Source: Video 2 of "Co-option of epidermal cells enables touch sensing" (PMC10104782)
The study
The authors image living Drosophila pupae to examine how touch-sensitive bristles differentiate within the epidermis, and use laser ablation and genetics to test interactions between bristle cells and surrounding epidermal cells.

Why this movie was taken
It belongs to the single-cell laser ablation experiments in the abdominal epidermis. One epidermal cell next to a bristle is targeted with a two-photon laser at 36-38 h after puparium formation, and the area is followed by confocal imaging. Diap1-GFP (green) is a reporter in epidermal nuclei; neur>RFP (magenta) is a nuclear marker driven by neur-GAL4, used to label the bristle cells (socket, shaft, neuron, sheath; socket and shaft nuclei are enlarged). Panels: left, merge; middle, RFP; right, GFP. Arrowheads were added by the authors; no label says what they mark. Methods give 10 s intervals around ablation and 5 min afterwards; movie times are not printed. Scale bar probably 5 µm, as in the matching figure.

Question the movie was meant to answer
After one epidermal cell beside the bristle is ablated, what do the remaining cells do, and do their position or marker levels change?

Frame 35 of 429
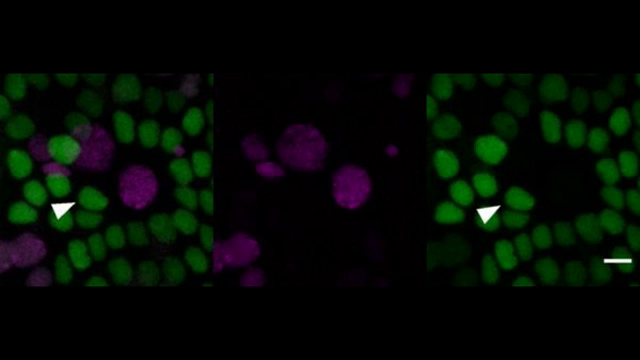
A touch bristle is differentiating here inside a single-layered epidermal sheet. In other work on the abdomen, one sensory precursor gives a socket cell, a shaft cell, a neuron and a sheath cell (PMC2409322). The shaft cell grows the hair, the socket cell surrounds its base, and the sheath cell wraps the neuron, whose dendrite meets the hair's base and is excited by deflection. The two huge neur>RFP nuclei are the socket and shaft cells, enlarged by endoreplication that supports heavy biosynthesis. The larger one, beside two small RFP-labelled nuclei that are probably neuron and sheath, is probably the shaft cell, since in thoracic bristles the shaft cell reaches higher ploidy than the socket cell (PMC3368872).

Ordinary epidermal cells carry Diap1-GFP at varying levels; diap1 is a target of Yorkie, the Hippo pathway effector (PMC4789802). One nucleus within the bristle cluster is larger and brighter than most neighbours and has little RFP of its own, the slight mixing at its edge probably being overlap in projection.

The opening card reads "F-Cell Ablation", so the arrowhead presumably marks the cell the authors call the F-Cell: an epidermal nucleus about 9 µm from the probable socket nucleus. As yet neither marker sets it apart, because its Diap1-GFP matches its brighter neighbours and its neur>RFP is at background. Removing it tests whether that place is fixed or can be refilled. The tissue appears intact, with no obvious wound.

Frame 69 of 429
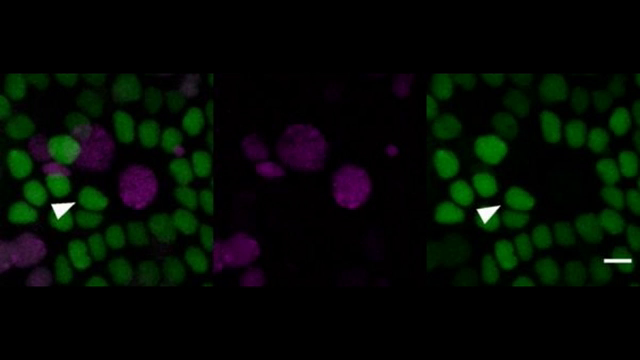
The bristle and its surrounding epidermis show no change: the socket and shaft nuclei, the two small RFP-labelled nuclei, the large Diap1-GFP-bright nucleus among them and the nucleus at the arrowhead all keep their places, shapes and marker levels. Even the fine grain inside the two polyploid nuclei repeats, so the authors are holding one image to present the arrangement. Little or no real time has passed, and this stillness cannot be taken as evidence that the cells are stable or that the reporters are steady.

The interval serves as the baseline. No nucleus has been lost, none has fragmented or condensed, and no neighbour has shifted toward the bristle, so there is still no sign of ablation or of a response to it. The arrowhead nucleus, the presumed target, remains an ordinary-sized, clearly Diap1-GFP-positive epidermal nucleus between the bristle cluster and the surrounding cells.

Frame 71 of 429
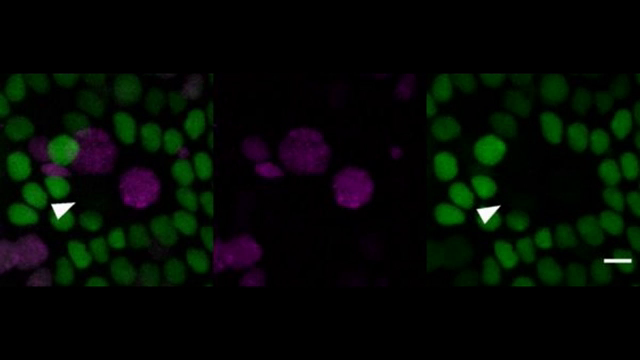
The laser has removed the arrowhead nucleus's signal, which confirms it as the target. The Diap1-GFP vanishes in one step between held image and new acquisition, leaving only a very faint haze and no bright fragments. That speed fits direct photodamage, probably rupturing the nucleus so that GFP disperses or is destroyed, rather than apoptosis with its slower condensation. Bleaching alone could also erase the signal, so the cell's death must be judged by whether the signal stays lost and neighbours move in.

Damage looks confined. The socket and shaft nuclei, the two small RFP-labelled nuclei and the bright associated nucleus all persist, and the other epidermal nuclei keep their Diap1-GFP. The epidermal nucleus that lay flattened against the target is now smaller in outline, rounder and slightly dimmer, perhaps because it was released from crowding, shifted in depth or was mildly affected by the laser. No neighbour has yet entered the gap, and no marker has switched on.

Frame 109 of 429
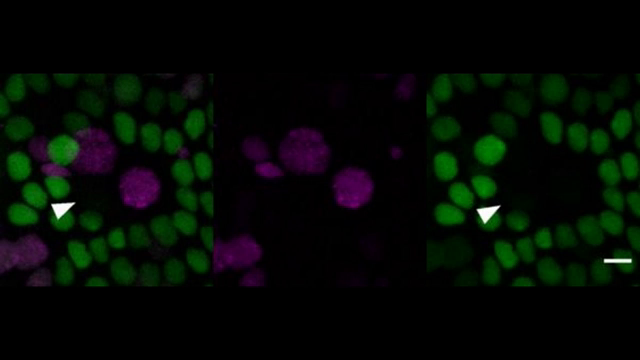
The epidermis shows no further response to the loss of the targeted cell. Its Diap1-GFP has not returned, no neighbouring nucleus has moved into its place, and the socket and shaft nuclei, the two small RFP-labelled nuclei and the bright associated nucleus keep their positions and marker levels. The grain inside the polyploid nuclei again repeats exactly, so this is probably one post-ablation image held for the viewer.

The stillness therefore cannot show that the gap is stable, nor separate killing from bleaching, since no time may have passed for GFP to recover. It does fix the starting state for any repair: a vacancy beside the bristle, bordered by intact Diap1-GFP-positive epidermal cells that could later spread or shift into it.

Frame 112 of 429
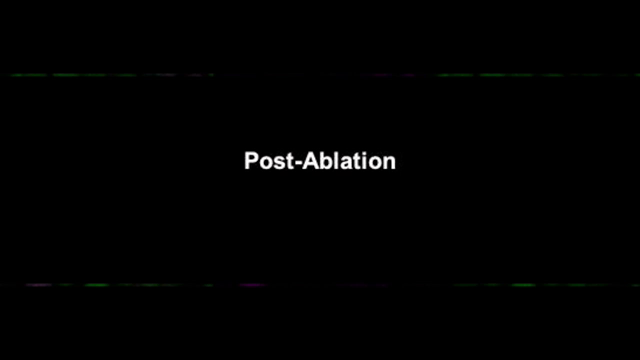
The epidermis cannot be assessed here: a "Post-Ablation" title card replaces the tissue, so the loss of signal is an edit and no cell has visibly changed. The card supports reading the earlier disappearance of the target's Diap1-GFP as the ablation step itself, and the coming images are probably the slower follow-up, taken every 5 min according to the methods.

The biology to test is how the sheet handles a missing cell. In other epithelia, neighbours close such a gap over minutes to hours by contracting actomyosin around it and spreading inward. Here that should appear as surviving Diap1-GFP nuclei converging on the vacancy beside the bristle. A cell that was only bleached would instead regain GFP in place as it makes new protein. If the bristle cells actively recruit or hold neighbours, one nucleus might move specifically toward the cluster, perhaps with altered Diap1-GFP.

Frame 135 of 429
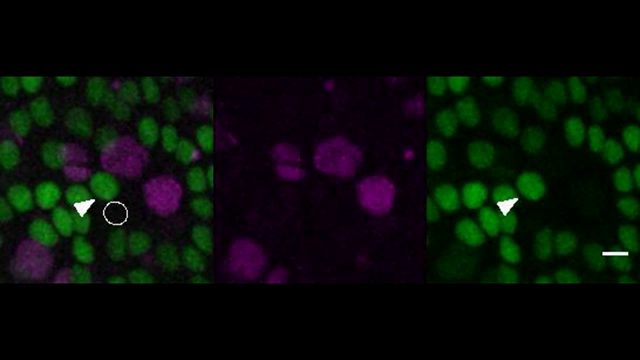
The epidermis has begun the follow-up period with the targeted cell still missing. The circle probably marks its former place, which holds no Diap1-GFP nucleus and no bright debris. Continued absence favours killing, but it does not exclude bleaching, because replacing nuclear GFP takes time and the delay since ablation is not shown.

The arrowhead now singles out a surviving cell: a large, Diap1-GFP-bright epidermal nucleus between the vacancy and the bristle cells. It is probably the bright associated nucleus of earlier notes, although the title card breaks the tracking. It has no detectable neur>RFP, so nothing suggests that it has taken on a bristle-cell identity. If the vacancy is to be filled, this cell is well placed to spread or shift into it, but no movement is yet established.

The socket and shaft nuclei and the paired smaller RFP-labelled nuclei persist without fragmenting, so losing the neighbour has not visibly killed the bristle cells.

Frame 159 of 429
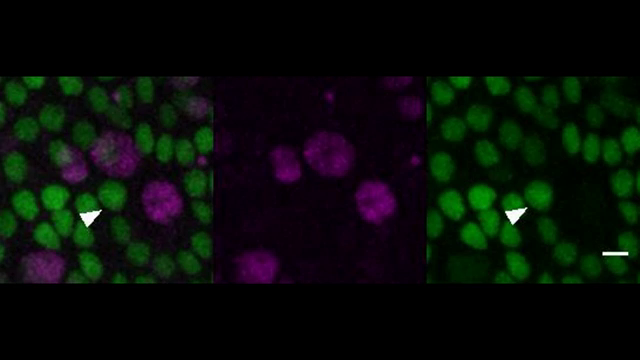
The epidermis is closing over the missing cell from both sides. The targeted cell's GFP has not reappeared, and the gap is shrinking because survivors draw together. This favours killing over bleaching.

The clearest mover is a dimmer Diap1-GFP nucleus from the far side of the vacancy. It has left its paired neighbour and travelled toward the bristle, against the drift of nuclei around it. The arrowhead nucleus has advanced from the opposite side, so the distance between the two has fallen by roughly 40%. Much of the arrowhead cell's displacement is shared with its row of neighbours, so bulk flow or drift could account for it. Relative to the socket and shaft nuclei, though, it now lies further along, closer to the space between them.

Neighbours probably spread or are pulled in by actomyosin tension, but no membrane or myosin is labelled. The arrowhead nucleus gains no RFP and shows no clear Diap1-GFP change, so this is rearrangement, with no sign of a new identity.

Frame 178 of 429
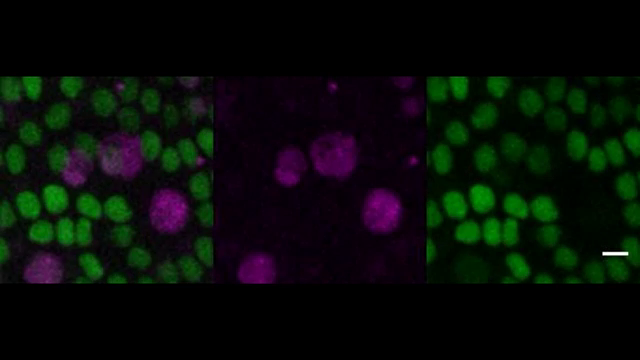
The survivors are rearranging as a sheet rather than being drawn one by one into the bristle. The nucleus that carried the arrowhead (the label is now gone) and the dimmer nucleus across the vacancy come about a fifth to a quarter closer. This fits further gap closure, with no sign of the ablated cell recovering.

The marked nucleus, though, moves away from one polyploid bristle nucleus while keeping its distance from the other, which shifts the same way. The earlier hint that it was advancing into the space between socket and shaft is therefore not sustained. It drops into line with its neighbours, becomes slightly smaller in outline, and stays Diap1-GFP-bright and without detectable RFP. Nearby nuclei also settle into more even rows, probably as contacts and cell packing readjust, though without a membrane marker contact exchange is unproven.

The weak GFP over one polyploid nucleus has a separate rounded outline, so it probably belongs to a cell at another depth.

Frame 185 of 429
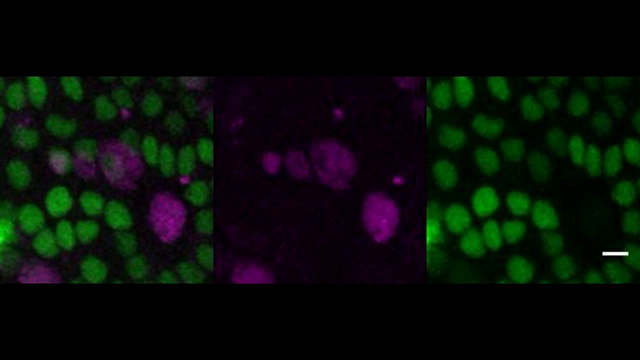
The cells inside the bristle organ are now rearranging while closure of the ablation gap appears to pause. The two small RFP-labelled nuclei, probably neuron and sheath, have slid from an overlapping pair into a line beside their polyploid partner, with the smaller one steadily moving outward. It now lies over or under a Diap1-GFP nucleus that has barely moved, so the mixed signal there is probably overlap in depth, with no sign that an epidermal cell is gaining neur>RFP. Both polyploid nuclei also look more elongated, perhaps from deformation or a shift in focal depth.

The previously marked nucleus keeps its Diap1-GFP, its lack of RFP and its spacing from both polyploid nuclei and the dimmer nucleus across the vacancy. Nearby, a tight epidermal trio loosens and tilts, probably as local packing readjusts. Whether this still answers the ablation or is ordinary morphogenesis cannot be told.

A very bright GFP body abruptly appears at the field's edge, away from the bristle; its identity is unclear.

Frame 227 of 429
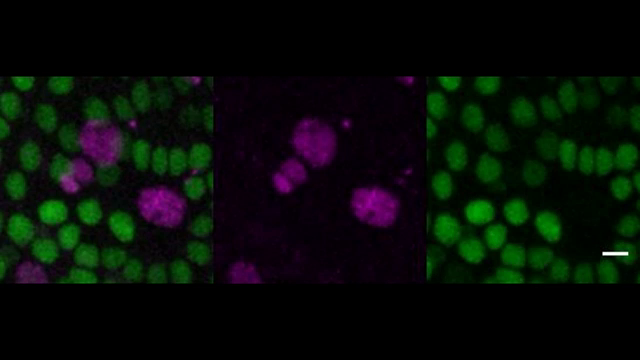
The bristle organ is turning as a unit while the marked epidermal cell stays beside one of its big cells. The polyploid nucleus with the two small RFP-labelled partners swings from a row into a diagonal and moves off, widening the gap between the socket and shaft nuclei by about a quarter. A similar widening occurs in the companion movie of a bristle with no ablation, so this is probably ordinary morphogenesis rather than a wound response. The arrowhead briefly returns to the large, Diap1-GFP-bright nucleus. That nucleus keeps close to the other polyploid nucleus, while its distance from the departing one grows by well over half. It may adhere to, or be confined by, this one bristle cell, whose nucleus rounds up and then elongates along a new axis.

The marked cell's Diap1-GFP edges up by roughly a tenth while its neighbours' typical level does not, a small difference that could be the start of a change in reporter activity. It still shows no RFP. Nuclei that had overlapped now slide apart: a dim epidermal nucleus emerges from under the polyploid one, and the smallest RFP nucleus largely clears a GFP neighbour, supporting overlap over mixed identity. The bright GFP body at the edge has gone, probably a passing object.

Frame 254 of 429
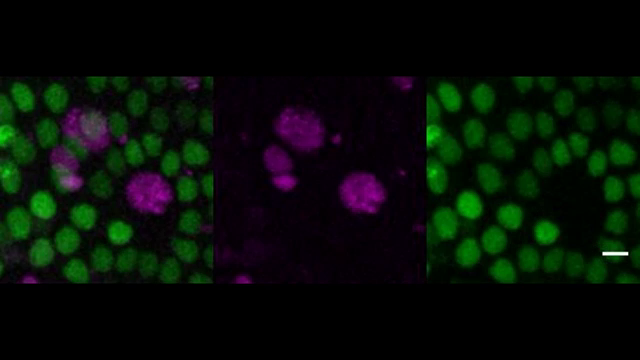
The marked epidermal cell is now raising its Diap1-GFP above that of the cells around it. It was no brighter than several neighbours before; by the end of this interval it is about a tenth brighter than at the start, its typical neighbours have dimmed slightly, and it has drawn level with or just passed the brightest nearby epidermal nucleus, at about 1.7 times the typical one. Because neighbours do not follow, a general rise in imaging brightness is unlikely, so this cell is probably increasing the reporter's expression, although nuclear compaction may add a little. It shows no neur>RFP, so this change comes without any visible bristle-cell marker.

The bristle cells keep shifting inside an otherwise intact sheet. The two polyploid nuclei move together and keep their spacing, and the two small RFP-labelled nuclei pivot around their large partner. The marked nucleus drifts further from that group. Its gap to the other polyploid nucleus narrows almost to contact, then reopens, so the cells may still touch but their nuclei move partly independently.

Nearby, a squeezed row of epidermal nuclei loosens into a staggered arc, probably bordering the large bristle cell's body as packing relaxes. GFP over the other polyploid nucleus matches an epidermal nucleus it slid beneath or above. Bright GFP bodies return at the edge, still unidentified.

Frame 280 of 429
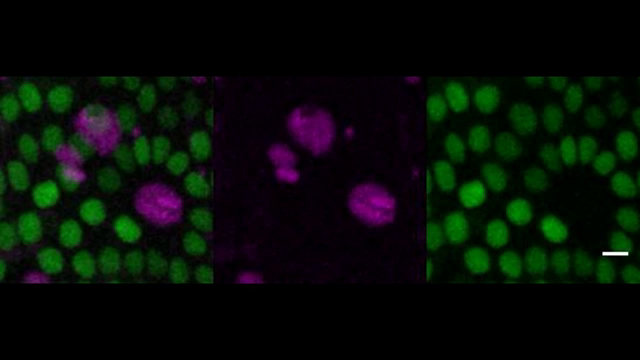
The marked epidermal cell is still part of the border around one large bristle cell, and the nuclei there deform as they shift. It seems to pass through one real change, shown twice: the tissue advances, the earlier image returns and is held with the arrowhead, then the advanced state reappears. That reversal is an edit; the cells did not move back.

In the advanced state, the nearby polyploid nucleus has elongated and moved toward the marked nucleus, closing their separation by about a fifth. The marked nucleus has changed from round to a tilted oval, and two neighbours farther round the border now lie narrow and parallel. This fits crowding around the large cell body, though unlabelled membranes leave contact unproven. The widening I noted earlier was therefore not lasting.

The epidermal GFP over the other polyploid nucleus has moved to its edge, again supporting overlap. The marked nucleus remains Diap1-GFP-bright without detectable neur>RFP, so the arrowhead flags its position and survival, with no visible switch in identity.

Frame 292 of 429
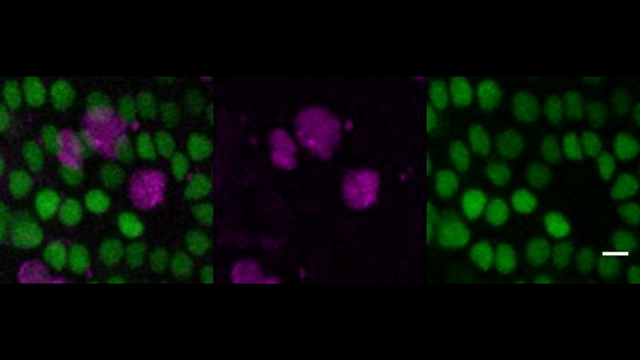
The large bristle cell beside the marked epidermal cell is reshaping repeatedly, so its elongation in my last note was a passing state. Its polyploid nucleus rounds up, flattens and rounds again, nearly touching the marked nucleus. It then jumps toward the other polyploid nucleus, cutting their separation by about a quarter, with a smaller, irregular outline. This probably reflects growth forces or cytoskeletal pulling inside the cell, although a tilt or depth change would also shrink the outline.

The marked nucleus rounds, narrows as the big nucleus presses close, then relaxes to an oval without following it. That fits passive deformation at a shared border. It stays Diap1-GFP-bright and without detectable RFP.

Farther from that border, one epidermal nucleus steadily wedges between two bright neighbours, turning a triangle into a nearly straight row. This suggests local intercalation, but contact exchange is unproven without labelled membranes. The small RFP nuclei draw closer together and largely uncover the Diap1-GFP nucleus they overlapped.

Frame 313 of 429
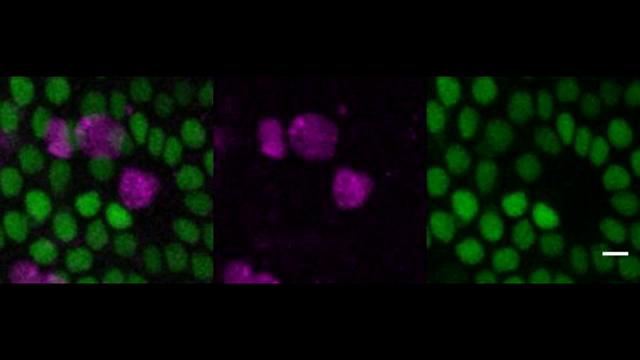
The big bristle cell beside the marked epidermal cell keeps shifting back and forth, so its jump toward its partner in my last note was one swing of a repeated movement. Its polyploid nucleus rounds up and withdraws, returns until it almost touches the marked nucleus, and then repeats the approach, ending close to it with an angular outline. Internal cytoskeletal pulling or bristle twitching could drive this, though tilt or small depth changes may contribute.

The marked nucleus deforms but is not displaced, staying beside the big nucleus. Its Diap1-GFP climbs by about another tenth while its neighbours' level stays flat, so the cell continues to separate itself from the surrounding epidermis by its reporter level, still without clearly detectable RFP. Its bright epidermal neighbour is briefly flattened and notched, then recovers, suggesting that strain spreads beyond the immediate border.

The other polyploid nucleus slides off one epidermal nucleus and up against a dimmer one, again supporting overlap in depth. The small RFP nuclei bunch together and swing back to its flank, reversing part of their earlier pivot. No epidermal cell is visibly lost.

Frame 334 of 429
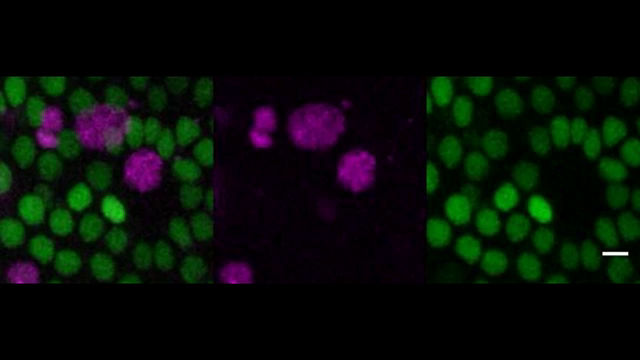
The marked epidermal cell is starting to show the bristle-cell marker. A very faint neur>RFP patch appears over its nucleus, grows to about an eighth of the brightest bristle-cell signal, and persists, while neighbouring nuclei stay at background. Its Diap1-GFP also rises by about another tenth, reaching twice the typical neighbour's level, so the GFP rise was already under way before RFP became visible. Neighbours with about four-fifths of its Diap1-GFP show no comparable RFP patch, and its RFP climbs far more steeply than its GFP, which argues against simple bleed-through. Even so, the signal is low and could come from a cell at another depth. If it strengthens in this nucleus, the cell is probably being co-opted by the bristle, perhaps through local signalling.

The signal emerges while the adjacent polyploid nucleus withdraws, widening the separation by over 40%. The marked nucleus stays in step with its epidermal neighbour, so close nuclear apposition is not needed for either signal to rise, though cell contact is unlabelled.

Across the organ, the two small RFP nuclei resolve into separate bodies and shift away from their large partner. A Diap1-GFP nucleus becomes clear between them, again indicating overlap in depth.

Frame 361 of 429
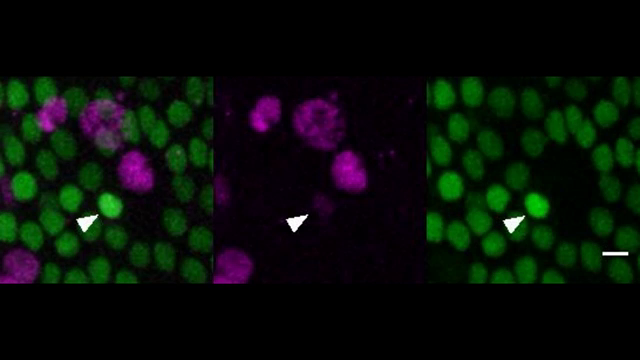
The marked epidermal cell now looks more convincingly like a neur>RFP expresser. Its RFP, above the level of its neighbours, grows by more than half, though it fluctuates, and the patch follows this nucleus as it shifts and reshapes, while comparably placed neighbours stay dark. Chance overlap in depth is therefore less likely, though the level is still far below the bristle cells'. GAL4 and then RFP must accumulate before a signal shows, so any switch probably began earlier, perhaps prompted by the bristle after its neighbour was lost. Diap1-GFP creeps up further, to more than twice the typical neighbour, so the cell is adding a marker while strengthening its epidermal one. Another weak RFP patch at the field's edge, of unknown origin, urges caution.

The adjacent polyploid nucleus flattens, rounds, then elongates, ending slightly closer. Its partner becomes mottled, with RFP-poor patches that could be nucleolar or chromatin domains, or a shift in depth. The two small RFP nuclei come to overlap again, so their separation was temporary.

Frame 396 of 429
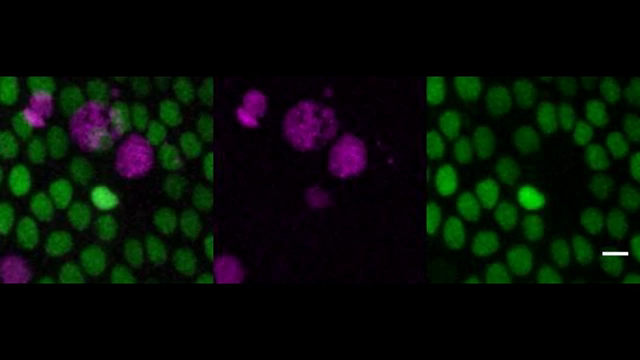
The marked epidermal cell is now quite convincingly building up the bristle-cell marker while keeping its epidermal one. Its neur>RFP, after an initial held image, rises by about half from a vague patch to a distinct nuclear body, still well below the socket and shaft nuclei. As the nucleus turns from an upright to a sideways oval with a blunt point, the RFP outline turns with it, which is hard to explain by another cell at a different depth. The weak edge patch that urged caution has gone, while this signal persists.

Diap1-GFP rises slightly and now stands about half again above the brightest nearby epidermal nucleus. The cell therefore seems to be co-opted by the bristle rather than converted into a socket or shaft cell; its nucleus shows no comparable enlargement. A local bristle signal is a likely cause, but nothing here reports one.

The adjacent polyploid nucleus rounds up and shifts about a fifth farther from it, toward its mottled partner. RFP nonetheless increases, so accumulation does not depend on the nuclei pressing together.

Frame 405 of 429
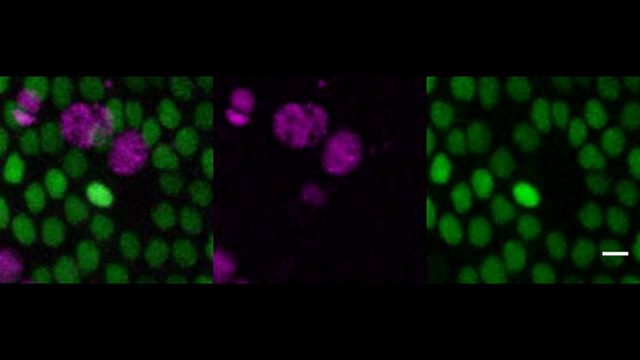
The marked epidermal cell holds its mixed state: neur>RFP stays in its nucleus at roughly the same low level and Diap1-GFP remains high. The RFP patch again follows the nucleus as it rounds up and settles into a tilted oval, which favours real expression, but the rise in my last note does not clearly continue over this short interval.

The cell shifts in nearly the same direction and distance as its nearest polyploid nucleus, but most of the surrounding epidermal nuclei move the same way by a similar amount. This is therefore probably drift or bulk tissue movement, and it gives no evidence that the cell is mechanically coupled to the bristle. The spacing between the two nuclei rises and falls slightly and ends where it began, while a few epidermal nuclei on the marked cell's other side shift somewhat farther than it does.

Both polyploid nuclei become briefly notched; the nearer one then smooths out while its partner stays lobed, probably from internal forces or tilt. The two small RFP nuclei separate again, the brighter one flattened into a wedge, so their overlap was again temporary.

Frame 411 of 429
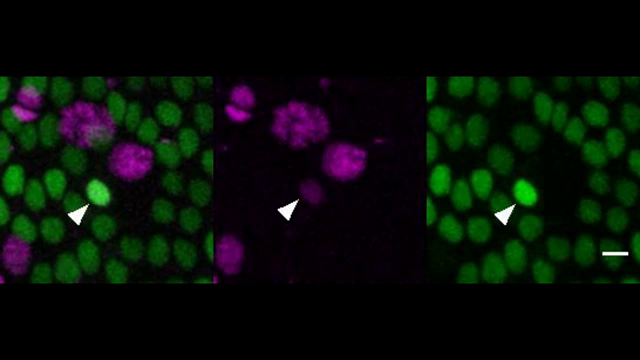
The marked epidermal cell keeps its mixed state, with low neur>RFP alongside high Diap1-GFP, and the returned arrowhead points to it. After one change the image is held, so the later stillness says nothing about stability. In that change the nucleus turns from a sideways to a steeper oval, and its RFP, previously an irregular patch, now fills a matching tilted oval. This again supports nuclear expression in this cell. RFP is slightly higher than in the previous image, within the size of its recent fluctuations but in line with the overall rise, and remains well below the socket and shaft nuclei.

The nearest polyploid nucleus rounds up and shifts away from its lobed partner, widening their spacing by about an eighth and closing on the marked nucleus by about a tenth. The marked nucleus barely moves, so the two nuclei shift independently here.

A large RFP-labelled nucleus, probably from another bristle, slides against a Diap1-GFP neighbour that stays nearly in place. That neighbour shows no obvious RFP, but one new image is far too short to test whether contact with a bristle cell induces the marker, since a reporter takes time to accumulate.

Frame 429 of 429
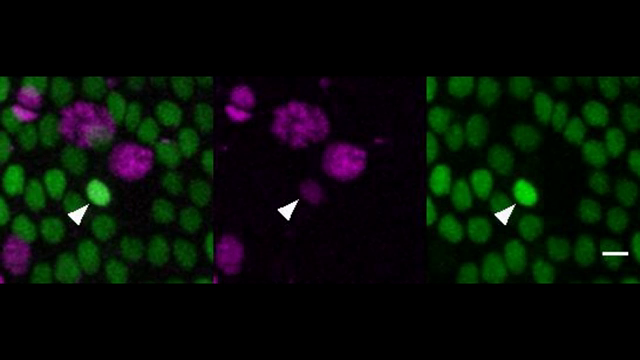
The bristle and its epidermis show no further change: every nucleus, and even the grain inside the polyploid ones, repeats, so this is the final image held under the arrowhead and does not show that the mixed state is stable.

The movie ends with the targeted cell's Diap1-GFP never seen to return, which supports killing over bleaching. A surviving epidermal cell beside one large bristle cell, probably the socket cell, now carries low neur>RFP and the highest Diap1-GFP of the surrounding epidermis, over twice the typical level, while its nucleus stays the size of ordinary epidermal nuclei. When first marked it was no brighter than several neighbours, so both markers rose in it during the follow-up. This fits co-option by the bristle, probably through a local signal, without conversion into a socket or shaft cell.

In the companion movie of a bristle with no ablation, one epidermal cell in the matching place follows the same course: Diap1-GFP rises first, then low neur>RFP appears. The survivor thus seems to have taken over the course expected of the lost F-Cell. Replacement is still an inference from one bristle, because the target was removed before it showed either change and the survivor's history is cut by the title card.

